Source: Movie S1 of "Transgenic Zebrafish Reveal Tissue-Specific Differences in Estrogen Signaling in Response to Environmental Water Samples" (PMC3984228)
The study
The authors expose transgenic zebrafish embryos and larvae to extracts of river water and use a fluorescent reporter to ask whether the water contains estrogenic chemicals and in which tissues, including heart and liver, estrogen receptors respond.

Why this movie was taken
It is a live view from the water-sample tests. A Tg(5xERE:GFP)c262/c262 larva was exposed from 2 days post fertilization to an extract of passively sampled water (sample 16, Hawksbill Creek, Virginia, diluted 1:500) and filmed the next day. Tandem estrogen response elements drive GFP, so bright signal (shown in grey) reports estrogen receptor transcriptional activity. Single panel, widefield fluorescence, 20X / 0.75 NA objective, 10 ms exposure per frame; 56 frames over 30 s (about 0.5 s apart), played at 5 frames per second. No clock, label or scale bar is visible in the frames supplied. The view is not stated for the movie; the paper's still images of similar larvae are lateral, anterior left, dorsal up.

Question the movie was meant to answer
Where in the live larva is reporter fluorescence seen after exposure to the water extract, and how do the fluorescent structures behave over the 30 s?

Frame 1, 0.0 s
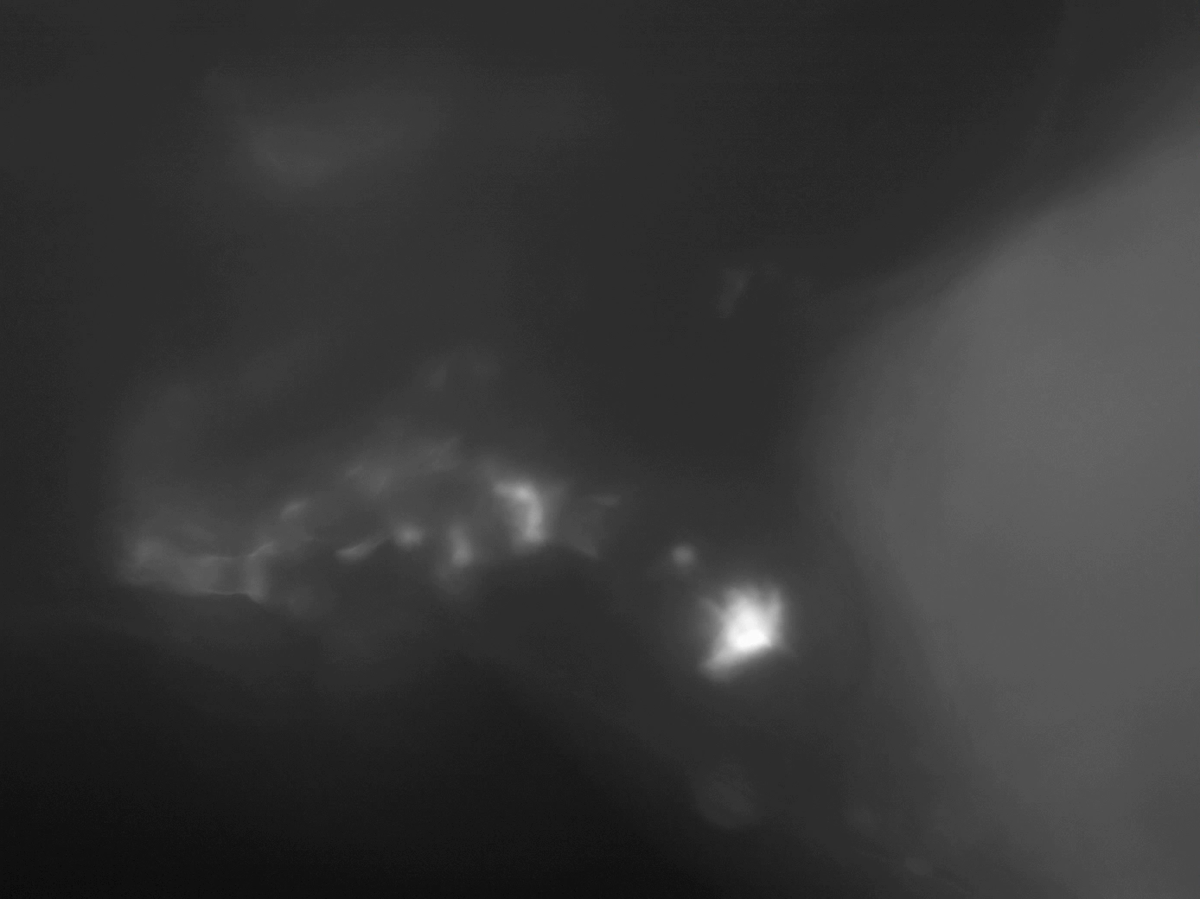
The system is the head and heart region of a live zebrafish larva, about 3 days old, reporting where its estrogen receptors are active after a day in river-water extract. Estrogenic chemicals diffuse into tissues and bind these nuclear receptors, which then drive GFP from the estrogen response elements, but only in cells that contain receptor. Because GFP takes hours to build up and is long-lived, its brightness records earlier signaling; over 30 s, changes should reflect movement rather than new transcription. At this age the heart beats two to three times per second, with valve cells between its chambers preventing backflow.

The response is already on and highly restricted. The strongest reporter signal lies in one compact, spiky cluster, probably a few cells, between the lower head and the broad glow of the yolk, which is probably autofluorescence. That is where the heart sits, so these are probably valve cells, though a still frame cannot prove it. Weaker, patchy GFP marks elongated cells along the ventral head, perhaps jaw or pharyngeal connective tissue. Most surrounding tissue is dim, arguing against a uniform response. Without an untreated larva here, I cannot assign all the signal to the extract. Rhythmic motion would test the cardiac identity.

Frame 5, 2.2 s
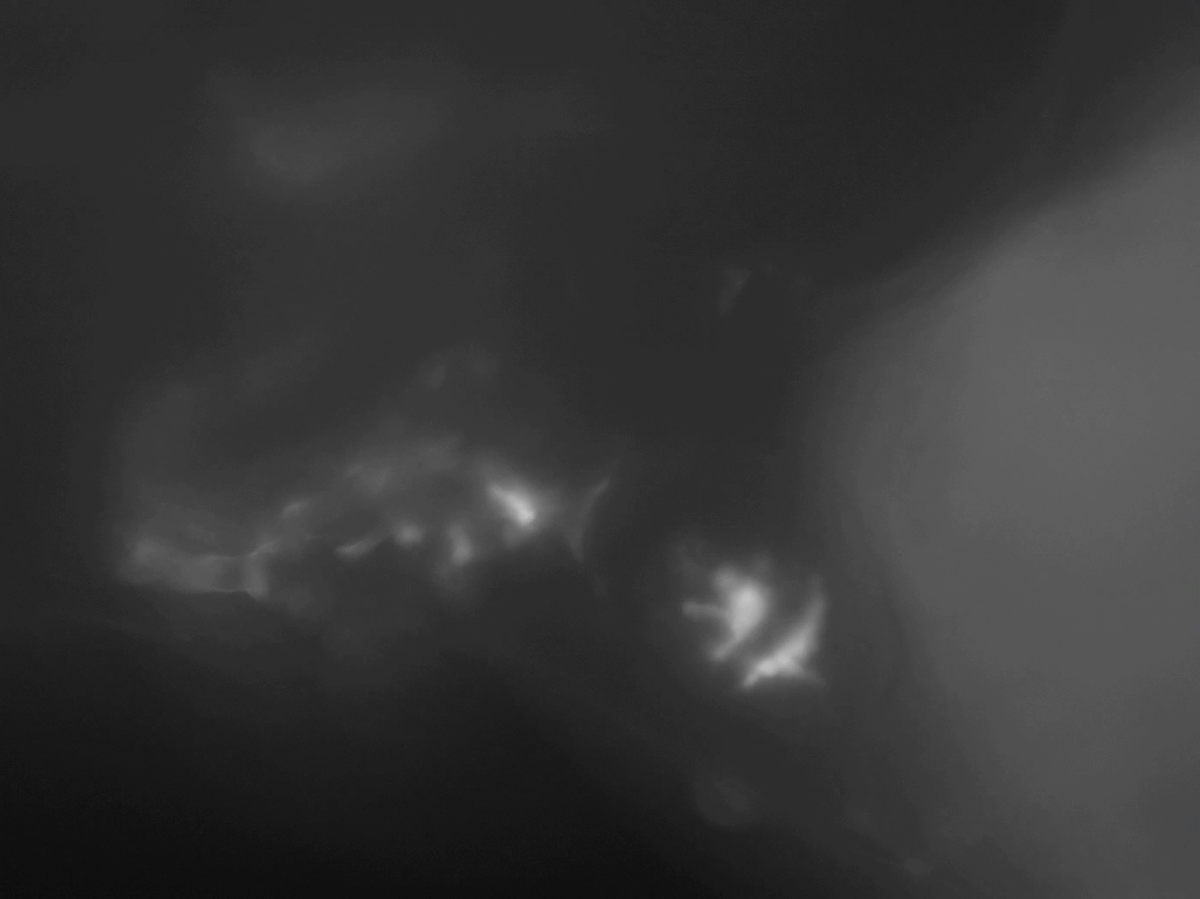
The heart is beating, and the estrogen-responsive cells ride with it. The single cluster is really two groups of GFP-positive cells, which part across a dark gap, come back together, stay apposed in the next sample, then part again by 2.2 s. Two facing groups that repeatedly meet and separate fit the leaflets of the atrioventricular valve, closing against backflow and opening to let the ventricle fill, which strengthens the valve reading. Their peak dims when apart because overlapping cells spread out and shift focus; GFP cannot be lost and remade this fast.

The rear end of the ventral head signal also moves, its bright cell switching between hooked and straight while a faint fan behind it narrows and splays. I earlier grouped this with jaw tissue, but it is probably the outflow tract or its valve, since the cells farther forward stay still. Sampling every 0.5 s likely skips beats, so neither heart rate nor stroke order can be read.

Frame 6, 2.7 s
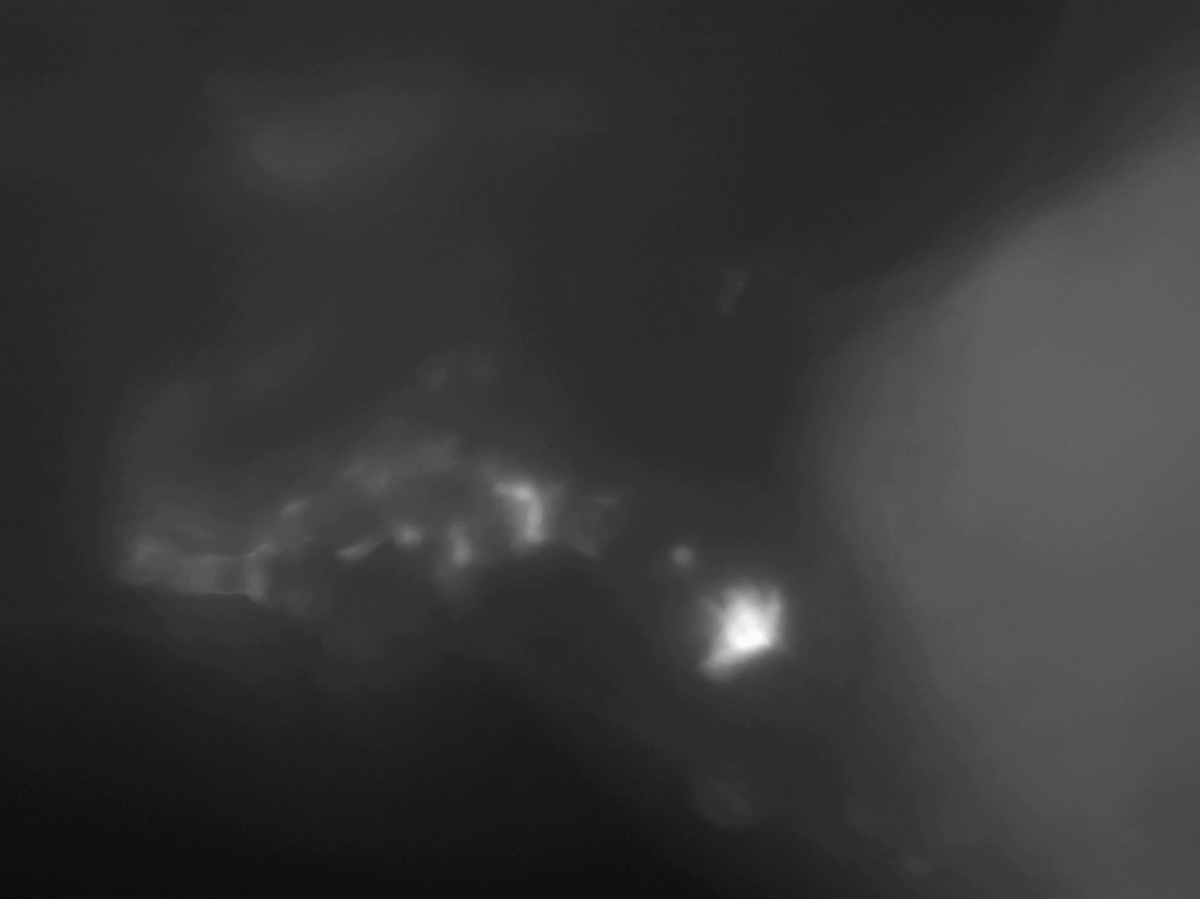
The atrioventricular canal has probably closed again. The two GFP-positive cell groups, separated by a dark gap at 2.2 s, are now pressed into one compact, bright cluster. The group nearer the yolk covered more of the distance, so the canal seems to narrow unevenly, although the whole heart also shifts as it beats. Overlapping, better-focused cells explain the brighter peak.

The presumed outflow tract changes in the same interval: its bright cell goes from straight to hooked, and the fan behind it loses its wide arc. This fits one pump, because when a ventricle contracts, its inlet valve shuts while blood leaves through the outflow. Which phase this is remains a guess, since a beat may be missed between frames.

A faint round spot is sharp again between the two sites. It was already in this place at 0.0 s, shifted with the heart at 0.5 and 1.6 s and blurred to haze at 2.2 s. Coming back to the same place with the same valve pose, it is probably a weakly GFP-positive cell in the ventricular wall moving in and out of focus; a passing blood cell is less likely. The forward head cells stay still.

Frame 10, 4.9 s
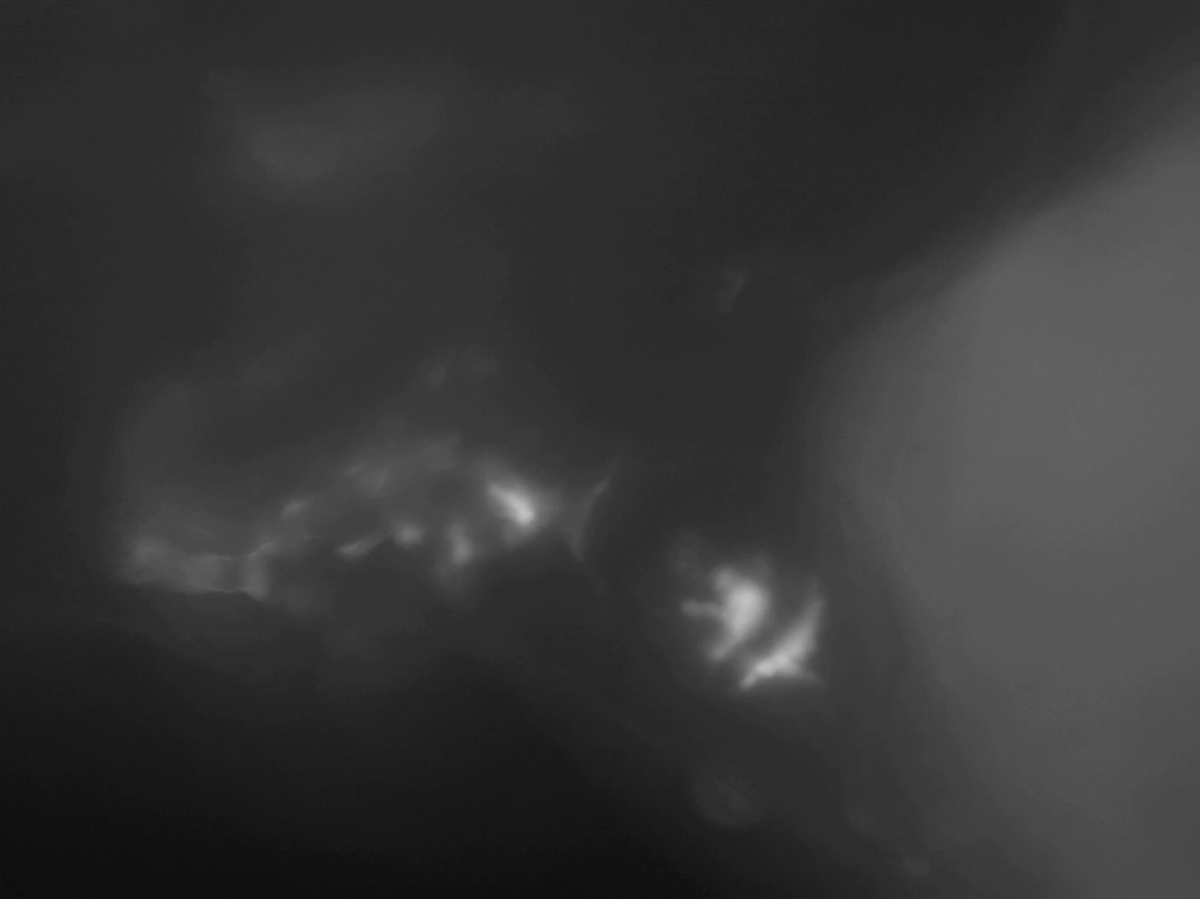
The ventricle is probably cycling through contraction and filling, carrying its estrogen-responsive valve cells through the same positions each time. The two GFP-positive groups part, meet, stay together for another sample and are apart again by 4.9 s, the yolk-side group again shifting more.

The closed valve is not one fixed state. It lies nearer the yolk at 3.8 s and nearer the outflow at 4.4 s, while the presumed outflow cell goes from fully hooked to partly straightened. A contracting ventricle can pull its inlet toward its outlet, so these may be early and late contraction. By 4.9 s the outflow cell is straight with the valve apart, which fits an outlet shut during filling. Beats are still skipped, so this order is inferred.

The faint round spot sharpens near its earlier place at 4.4 s and blurs again. That return favors a weakly GFP-positive cell in the heart wall over a passing blood cell. The forward head cells stay still.

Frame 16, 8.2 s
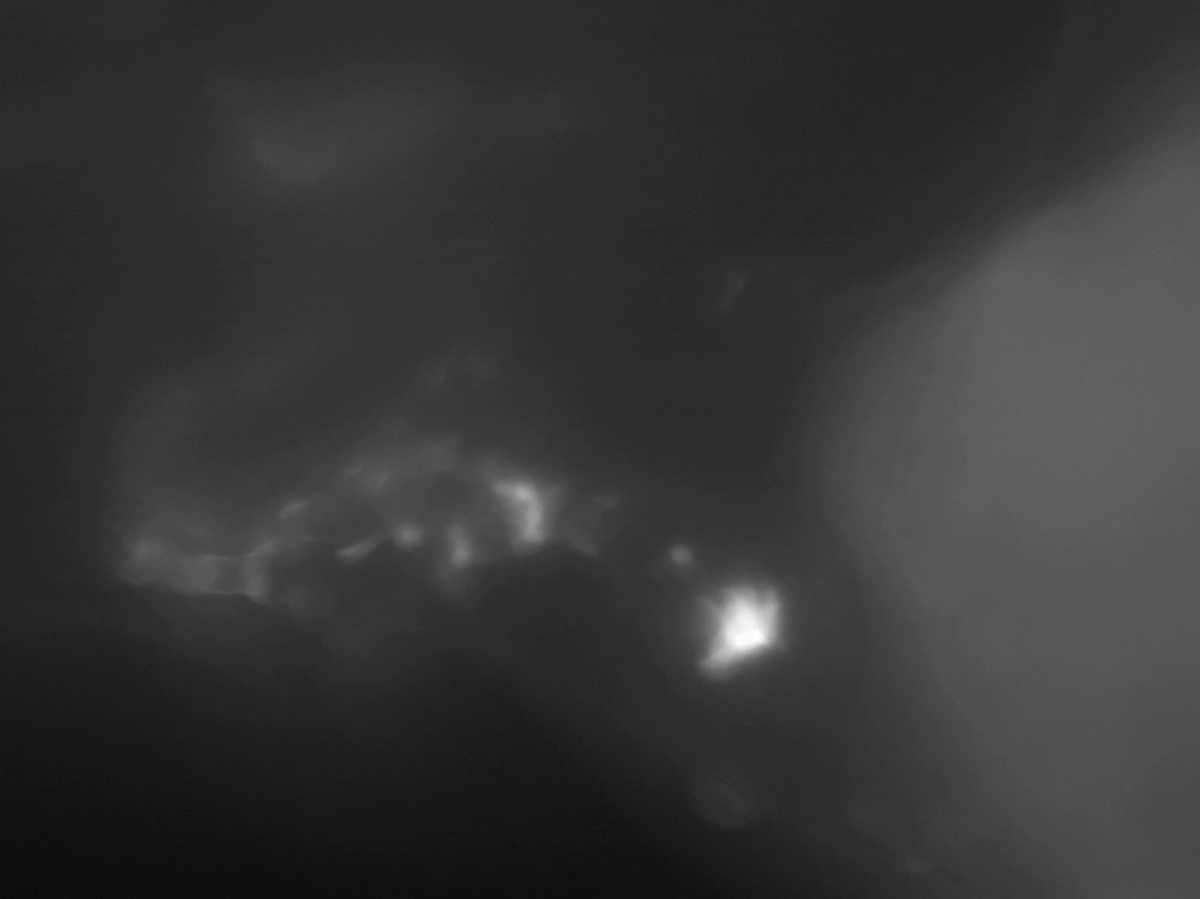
The heart is beating regularly enough that its estrogen-responsive valve cells return to the same poses every five samples: the parted groups at 4.9 s recur at 7.6 s, and the compact cluster at 5.5 s recurs now.

Five poses repeating over about 2.7 s suggest a whole number of beats fits that span. This revises my earlier view that rate and order were unreadable. Sorted by smooth motion, one beat would run: valve parted near the yolk, shut there, drawn toward the outflow while shut, reopened there (6.0 s), then carried back. Contraction followed by filling would produce that path, with the outflow cell hooked early and straightening later. Seven beats per 2.7 s, about 2.6 per second, would fit that order and a larva this age, but it is inferred.

The faint round spot returns with the same poses, which strongly favors a wall-attached GFP-positive cell. The forward head cells stay still, and no new tissue gains signal.

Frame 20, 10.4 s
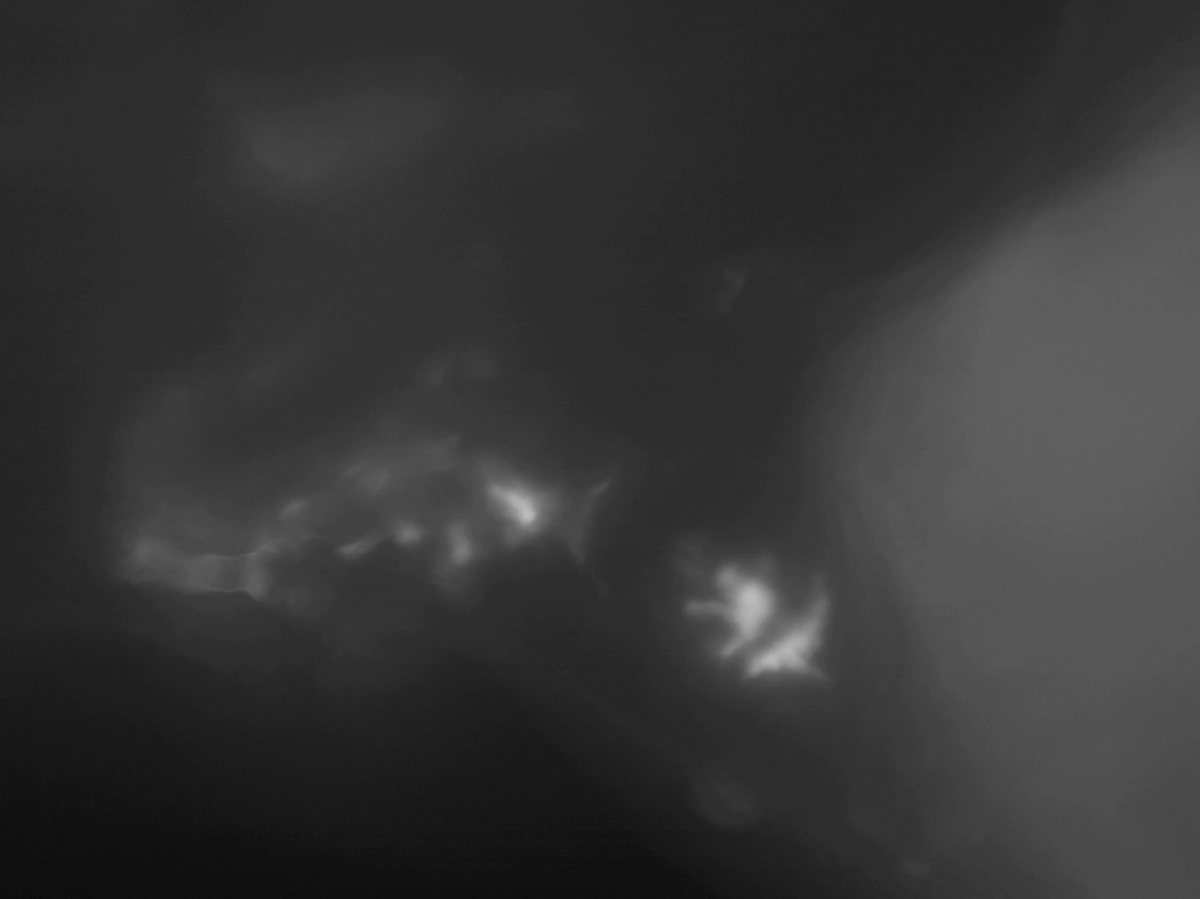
The heart keeps a steady rhythm: the estrogen-responsive valve cells have now passed through the same five poses four times, and the parted groups at 10.4 s match 7.6 s. The repeat strengthens regular beating but not the order of poses. Run backwards, they would imply about 3 beats per second instead of 2.6, also normal at this age, so only the mechanics favor contraction followed by filling.

The two open poses differ. At 8.7 s, near the outflow, the yolk-side cells bow into a thin arc across a clear gap. At 10.4 s, nearer the yolk, they form a broader triangle across a narrower gap. These may be early filling, with inflow bending the leaflet, and late filling, just before closure; tilt could also contribute.

The faint round spot moves with the shut valve, shifting toward the outflow between 9.3 and 9.8 s, as a wall-attached cell should. The forward head cells stay still.

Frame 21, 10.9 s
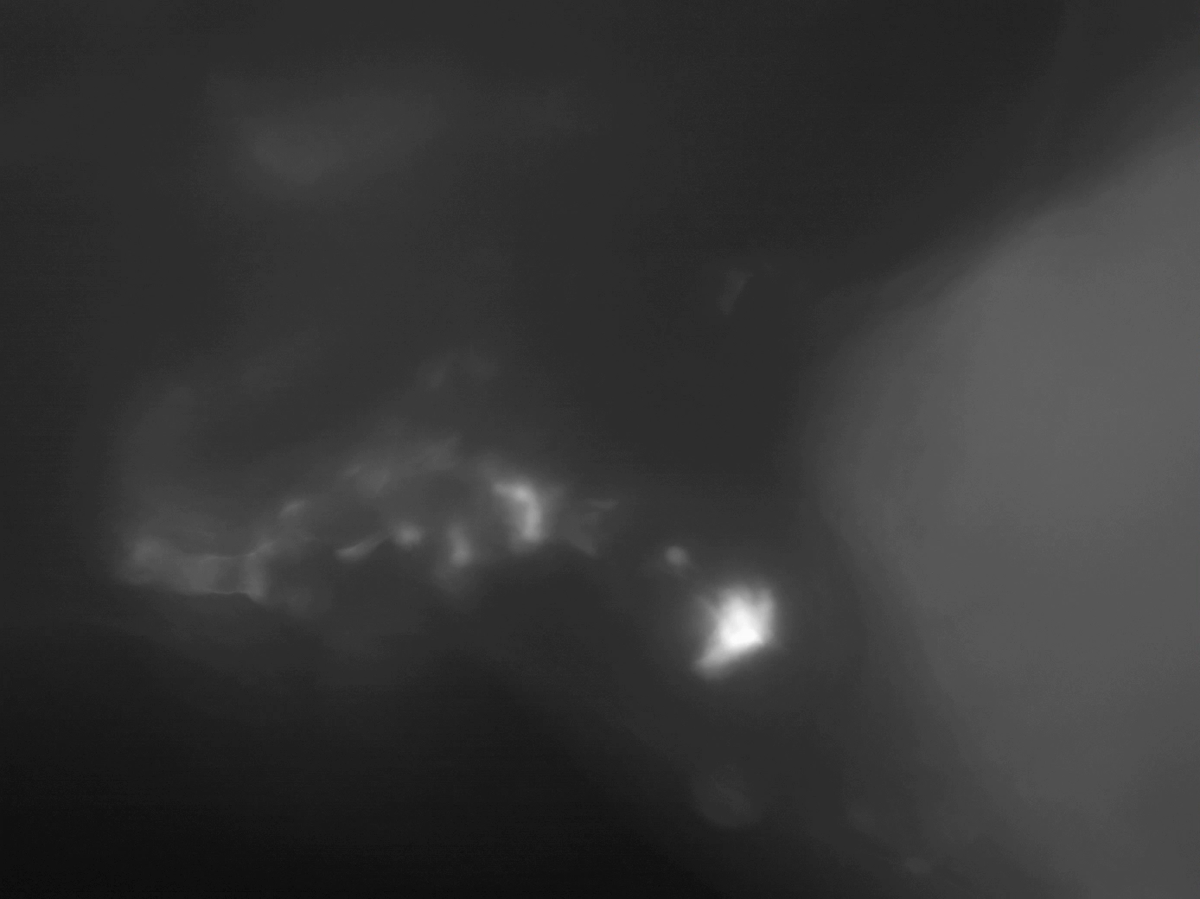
The valve has shut again on schedule. This pose has now appeared five times at 2.7 s spacing, at 0.0, 2.7, 5.5 and 8.2 s and now, showing that the larva's heart has kept a steady rhythm. The two estrogen-responsive cell groups now form one compact cluster with no gap visible between them. It sits about where the outflow-side group lay, so the yolk-side group covered most of the distance. A widefield view cannot show whether the canal is sealed, because overlapping cells would also hide a narrow opening.

In the order I proposed, this is probably mid-contraction, after early closure and before the shut valve is drawn farthest toward the outflow. The presumed outflow cell is strongly hooked and its fan has folded narrow, as expected if the outlet is deformed by ejection. The round wall spot is sharp again beside the cluster. About 1.4 beats probably separate these samples, so this is not one directly observed closure. The forward head cells are unchanged.

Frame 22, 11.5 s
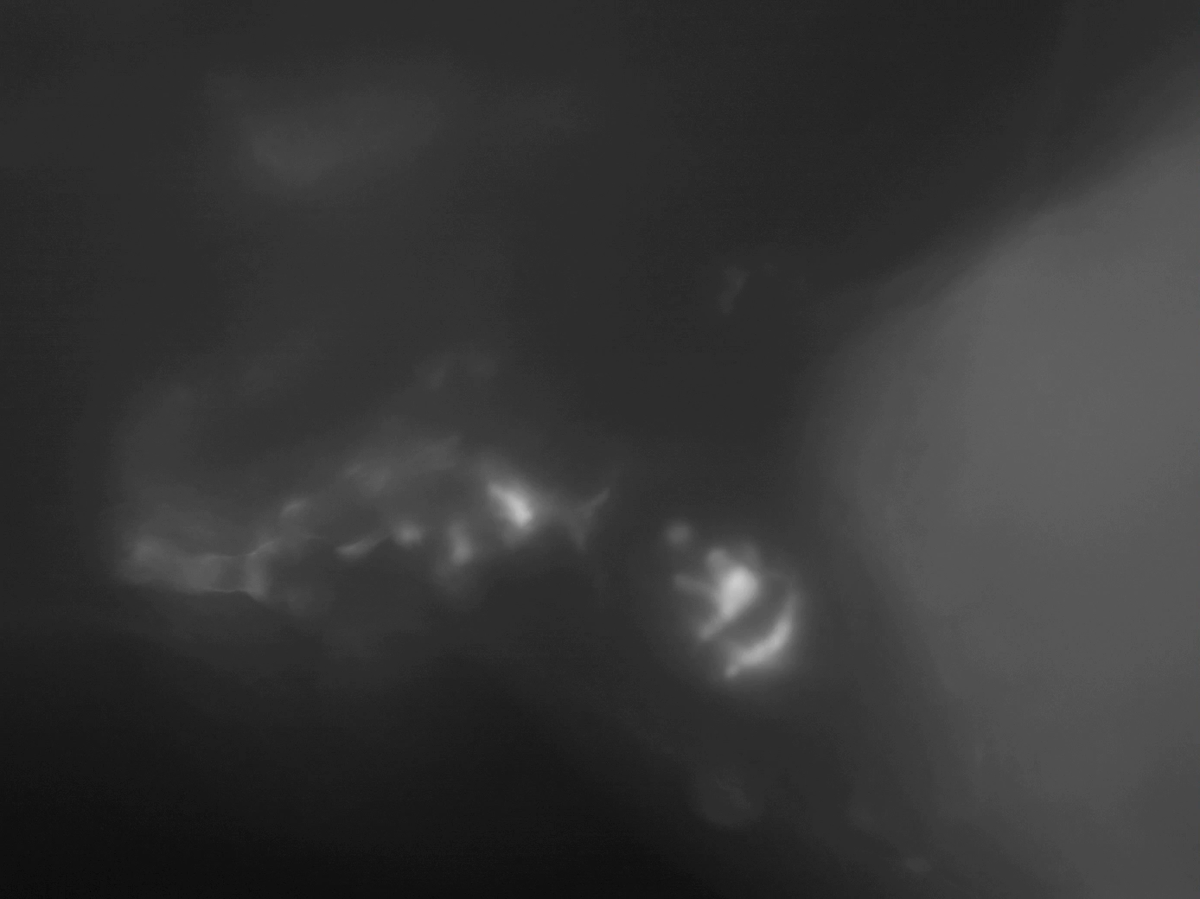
The valve has reopened, and the heart is probably entering early ventricular filling. The two estrogen-responsive groups are separated by a clear gap, with the yolk-side cells stretched into a thin arc and the outflow-side cells carried dorsally. This open pose has recurred every 2.7 s since 0.5 s and matches 3.3 and 8.7 s most closely, so the larva's rhythm is holding.

The round wall spot also shifts dorsally and blurs, so more than half of the outflow-side cells' movement may belong to the heart wall. Relative to that spot, the yolk-side group moves far more. The bowed arc probably shows that leaflet or canal wall being deformed by inflow.

With the groups apart, the outflow-side cells show several blunt projections pointing away from the gap. These may be endocardial cell extensions anchoring the leaflet, although separate neighbouring cells could look the same.

The presumed outflow cell has straightened and its fan splays again, as expected if ejection has ended. The forward head cells are unchanged.

